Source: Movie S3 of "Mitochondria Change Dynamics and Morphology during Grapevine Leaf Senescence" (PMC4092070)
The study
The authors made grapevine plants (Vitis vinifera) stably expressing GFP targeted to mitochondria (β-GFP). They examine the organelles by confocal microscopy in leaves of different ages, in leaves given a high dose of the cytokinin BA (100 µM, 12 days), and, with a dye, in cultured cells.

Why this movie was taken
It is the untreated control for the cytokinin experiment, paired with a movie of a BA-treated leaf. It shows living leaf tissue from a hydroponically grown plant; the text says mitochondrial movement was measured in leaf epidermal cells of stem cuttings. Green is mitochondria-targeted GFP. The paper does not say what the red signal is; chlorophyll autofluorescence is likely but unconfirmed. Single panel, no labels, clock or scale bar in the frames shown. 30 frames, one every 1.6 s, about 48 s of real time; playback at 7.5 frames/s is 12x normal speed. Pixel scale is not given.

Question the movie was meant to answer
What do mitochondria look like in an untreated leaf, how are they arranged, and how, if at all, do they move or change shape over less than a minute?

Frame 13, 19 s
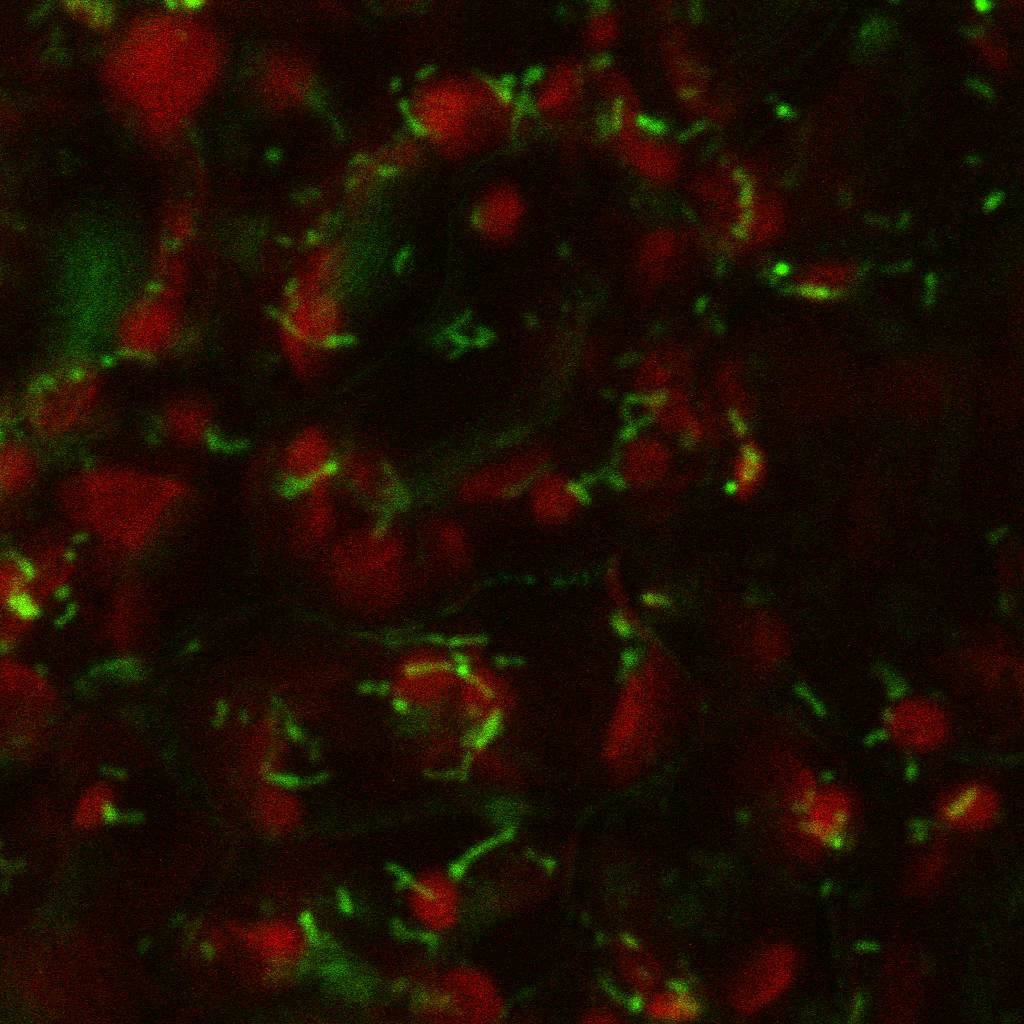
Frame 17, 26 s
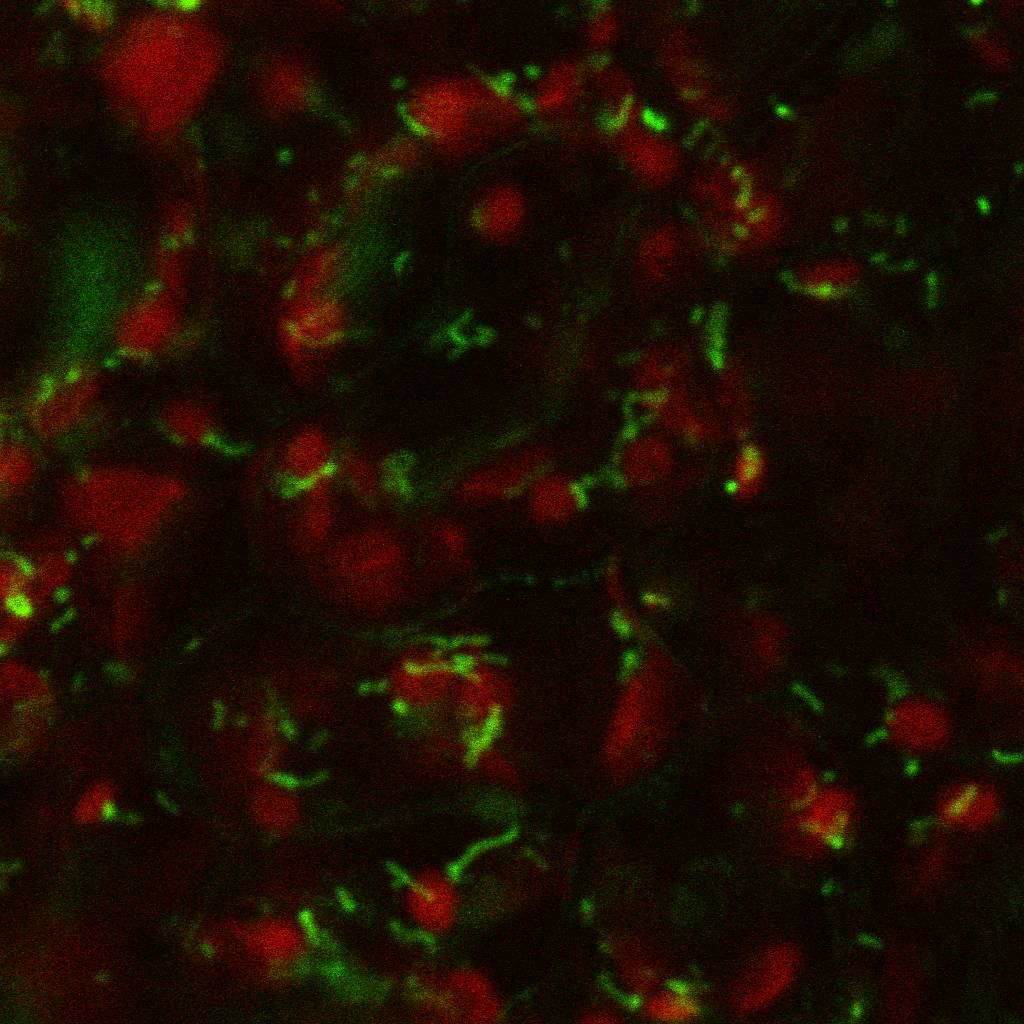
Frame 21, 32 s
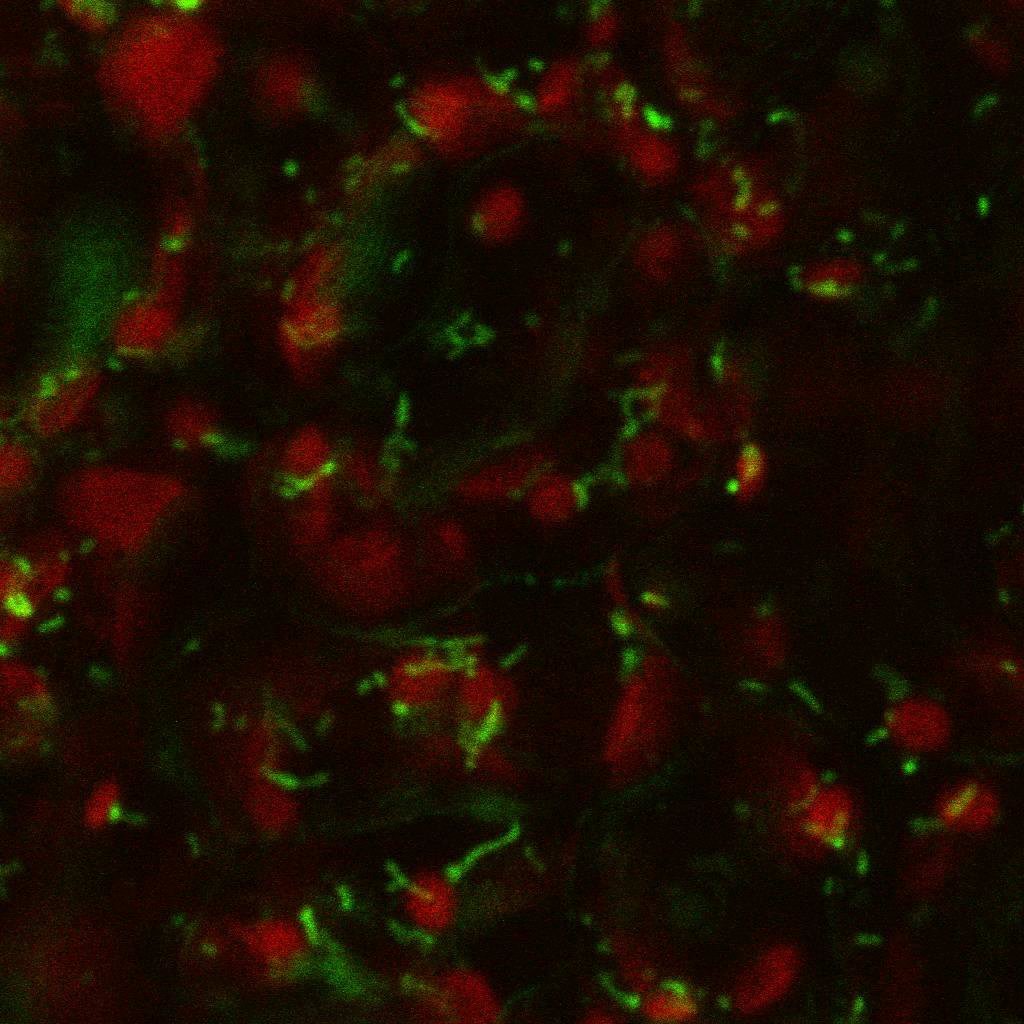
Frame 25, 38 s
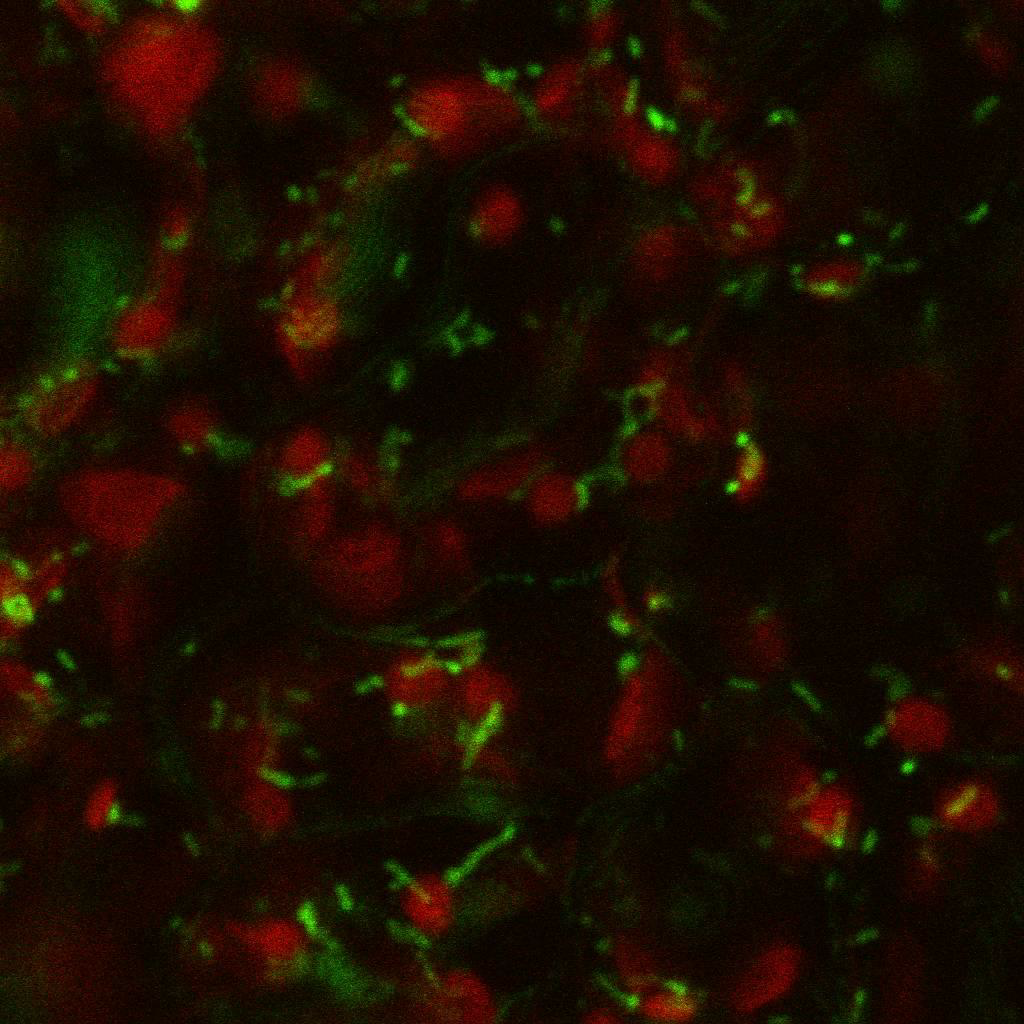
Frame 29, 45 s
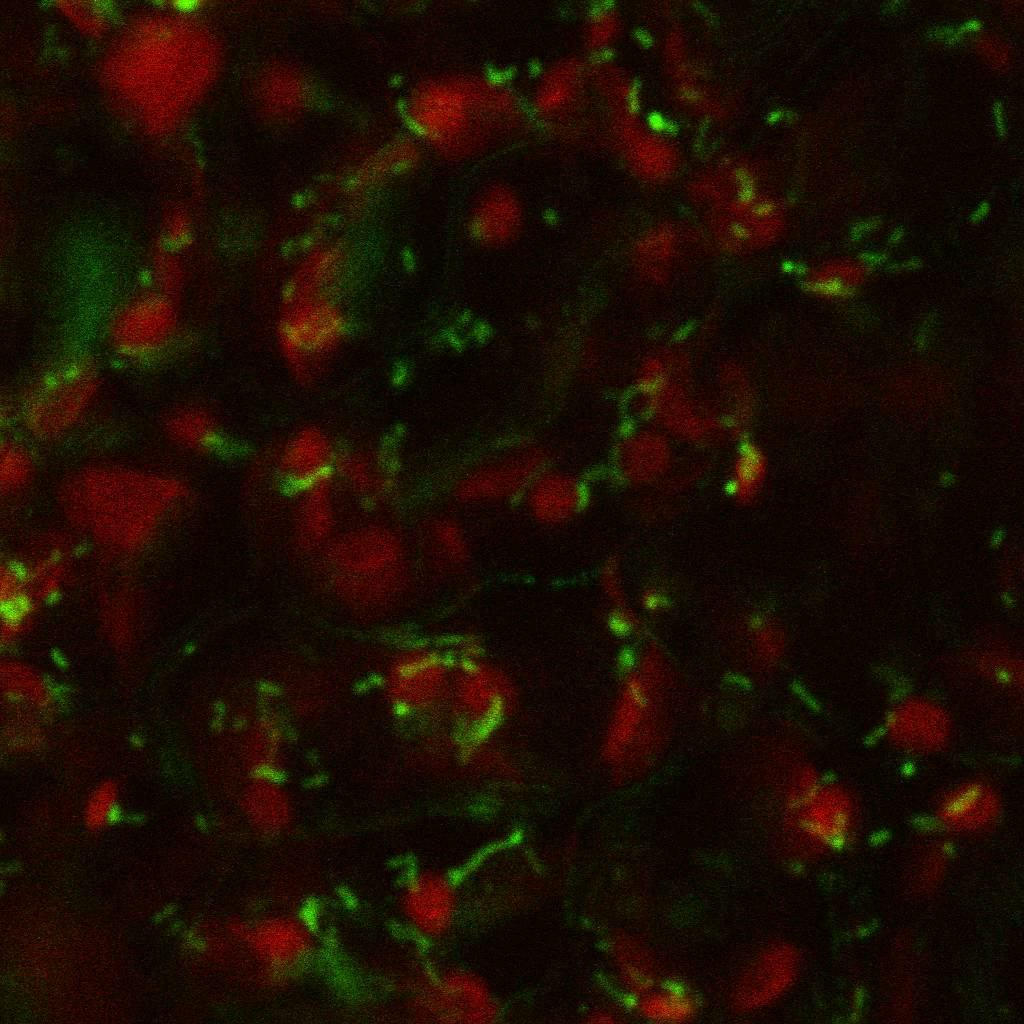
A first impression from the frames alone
An open ladder of mitochondria closes into a persistent ring around a dark centre. Seen: at 0-13 s the upper chain is a set of short side-arms on a stem. From about 16 s these enclose a dark triangle, and by 35-46 s the outline is rounder and still closed, while the stem between the two round bodies stays put. The notes treat this chain only as persistent and do not explain the ring. Inference: several mitochondria may be touching end to end, one mitochondrion may have closed by fusion, or mitochondria may be wrapping an unlabelled object such as a peroxisome, lipid body or small plastid. The change from polygon to rounder outline would suit one tensioned, continuous tubule better than loose rods, but blur could also round it.

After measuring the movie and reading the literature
Mitochondrial loop gapes, then closes on one side
In one spot of one grapevine leaf movie, a hairpin-shaped group of mitochondria gaped and then closed on one side within about two seconds into a loop that mostly lasted half a minute; whether it fused or only touched could not be tested.

The key question, fusion or touching, cannot be answered from this movie: it has one optical plane, no photoactivation and no second label. What follows rests on one event in one of four movies.

Most mitochondria in this untreated grapevine leaf are short rods, singly or in chains beside red bodies that are probably chloroplasts. The reader saw an open ladder close into a ring. The ring is there, and a detector run identically on every movie follows it in all 21 frames from 10 to 30. The story needs changing.

The structure is a hairpin. Its two limbs are joined on the right throughout. On the left they lie almost together at first, part at about 6-13 s, and meet again. The weakest point of the left path is 56 at frame 1, 17-23 in frames 5-9, 31 at frame 10 and 58 at frame 11. The link signal doubles between frames 10 and 11, from 33.1±0.9 to 70.0±1.8, with no focus step and under one pixel of field drift.

Several measurements go against a neat closing ring. The link flickers: 4 of its 29 frame steps exceed 20 units, and the closing step is only the largest. It weakens at frame 22, and the lower right weakens in frames 28-30. The outline is roundest mid-movie, then elongates. An apparent two- to three-fold growth of the hole is mostly due to dimming limbs; measured independently of brightness it is 23%. The stem does not stay put: it and the round red body move about 8 pixels, so moving cytoplasm may stretch the loop. That is inference.

What filled the gap? No visitor is seen. Neighbouring parts lost about what the gap gained, but the error is nearly as large. A limb swinging or unfolding onto the stem is simplest; tilting into focus remains possible. A second dark space in the same movie is bordered by several rods, so touching is enough. Wrapping an unlabelled body is unlikely but less excluded than I first thought.

None of the other three movies shows a matching event. The paper calls these mitochondria 'dynamic branched structures', names rings only in dying cultured cells, and shows unremarked loop-like tangles in Fig. 5D. An Arabidopsis study already reports loops and circles linked to the endoplasmic reticulum. What remains is one timed example: low interest.

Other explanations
1. Self-fusion into a true closed ring (about 25%, inside the 75%). For: abrupt, mostly persistent. Against: link flickers in 4 of 29 steps; weak junctions at frames 22 and 28-30; untested.

2. Projection of limbs at different depths, or a limb tilting into focus (about 14%). For: one plane; upper tip dims as the link appears, as an end pointing along z would; abrupt brightness steps could be z movement. Against: no field focus step; clean hole for 20 frames.

3. Wrapping of an unlabelled peroxisome, lipid body or small plastid (about 9%). For: the hole is rounder mid-movie, and the brightness-independent growth after closure is only 23%, which weakens my earlier argument from two- to three-fold growth. Against: no clear hole in frames 1-3; outline elongates again; no distinct red body in the hole (hole red 21-36, cytoplasm at left 17-23, right red body 60-68).

4. Swollen or torus mitochondrion from stress or low oxygen (about 1%). Against: thin limbs in a chain, neighbours are rods.

5. Drift, focus, bleaching, bleed-through, repeated frames (about 1%): checks.

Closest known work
Nearest: PMC4585081 (opened), Arabidopsis mitochondria with ER. Same: elongated plant mitochondria morph frequently into apparent networks, sinuous forms, loops and circles; rings are listed as transient shapes; linked to the ER. Differs: Arabidopsis; its pictured torus forms (Fig. 2D,E) are low-oxygen expanded discs; the passages read time no loop closing. Left as new: one timed example in untreated grapevine leaf.

PMC5762872 (opened): animal cells; uncoupled 'ring' mitochondria are mostly indented spheroids; cites self-fusion rings after hypoxia. Same: a dark centre need not be a hole. Differs: drug-treated, swollen.

PMC13123921 (opened): plant fusion proteins PMF1/PMF2; its 'donut' is outer-membrane label, not a matrix loop.

PMC4092070 (source, opened): ring-shaped mitochondria in senescent cultured cells.

PMC9632854, PMC9802074, PMC4740372 (not opened; openings only): plant organelle contacts; no mitochondrial ring mentioned there.

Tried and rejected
Two- to three-fold growth of the hole: my own first measure, largely a fixed-threshold effect of dimming limbs; brightness-independent growth is 23%.
Steadily rounder outline: rejected.
Stem staying put: rejected.
Arrival of another mitochondrion: none seen, but the summed-signal test is only sensitive to about 3k units.
Drift, focus step, repeated frames, bleaching, bleed-through: rejected.
Other ring candidates in S3 at (316,340) and (18,600): neither is a clear closed ring.
Brightness equalisation as a fusion test: not usable, thickness and depth confound it.
No micrometre values: pixel size not given.
Other searches gave no closer paper.

